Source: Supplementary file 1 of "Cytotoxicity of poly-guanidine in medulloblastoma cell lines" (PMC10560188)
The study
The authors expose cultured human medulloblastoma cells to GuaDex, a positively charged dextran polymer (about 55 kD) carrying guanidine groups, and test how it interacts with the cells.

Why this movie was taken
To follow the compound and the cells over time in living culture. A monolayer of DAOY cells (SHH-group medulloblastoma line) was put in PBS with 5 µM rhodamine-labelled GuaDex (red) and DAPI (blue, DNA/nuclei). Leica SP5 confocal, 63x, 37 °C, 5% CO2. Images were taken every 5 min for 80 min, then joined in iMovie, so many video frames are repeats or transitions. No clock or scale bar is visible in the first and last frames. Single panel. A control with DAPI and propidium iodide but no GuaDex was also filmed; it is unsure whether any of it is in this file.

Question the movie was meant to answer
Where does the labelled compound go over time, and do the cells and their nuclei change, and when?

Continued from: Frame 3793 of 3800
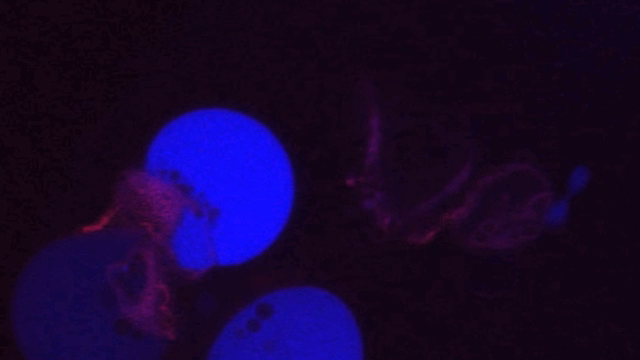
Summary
DAOY cells normally exclude a 55 kD polymer, but GuaDex's guanidines can pair with anionic membrane groups. The file shows 38 still views of 100 frames each, 33 of them different. Spread evenly over 80 min, 1000 frames would be about 21 min; with changing optical sections, all times are rough.

At frame 1 GuaDex already marked grainy cytoplasm, blebs and rims around nuclei, and DAPI strongly stained the nuclei. By frame 1001 (~21 min) DAPI-stained material stretched from the paired nuclei as a plume, which later turned and faded. Between about frames 1201 and 1653 (~25–35 min) the small cluster's cell put out a large, DAPI-filled balloon. Between frames 2101 and 2401 (~44–51 min) the paired nuclei lost almost all DAPI, leaving a GuaDex-rimmed hollow, while a diffuse DAPI haze appeared nearby. Around frame 2800 (~59 min) the cell with the indented nucleus ballooned too, and the satellite body widened until about frame 3001. From frame 3207 (~68 min) sizes levelled off.

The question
The movie answers this partly. GuaDex is on cytoplasm, blebs and nuclear rims from the start, and later also on membrane folds, puncta and, very faintly, the balloons' margins (frames 1, 401, 1993, 3053). Nuclei do not fill with it. Over the indented nucleus, label was strongest early, about half to 60% of the cytoplasmic level, and fell to about an eighth by frame 1993. Weak early entry and out-of-focus light cannot be separated, and overlap in the neighbour leaves entry possible there. Cytoplasmic label also fades, probably partly by bleaching.

The cells do change: the plume, a first balloon, emptying of the paired nuclei, then two more balloons. Some DAPI lobes and small bodies appear, but no nucleus is seen breaking apart. The file shows no identifiable control, and PBS, DAPI and light could also injure cells, so it cannot establish that GuaDex caused this.

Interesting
First, the balloons fill with DAPI-binding material but not GuaDex, and GuaDex-rimmed nuclei persist at their bases (1653, 2850). They are probably plasma-membrane blebs containing leaked RNA or DNA; swollen nuclei are the alternative. I am fairly confident. Membrane and lamin markers, z-stacks, and RNase or DNase treatment of permeabilised samples would distinguish these.

Second, GuaDex rims nuclei in the first image, so it may already have crossed the plasma membrane and bound the nuclear envelope. In glioma cells its authors describe interaction with both membranes (PMC9098561). Moderate confidence; imaging from before addition, with a lamin marker, would test it.

Third, the paired nuclei lose DAPI and do not regain it when the same section returns (2150, 2451), while haze spreads nearby. They probably ruptured and released DNA, leaving ghosts; bleaching could contribute. My confidence is moderate. Histone-GFP, an impermeant DNA dye and full z-stacks, with PBS-only and unilluminated controls, would test it.

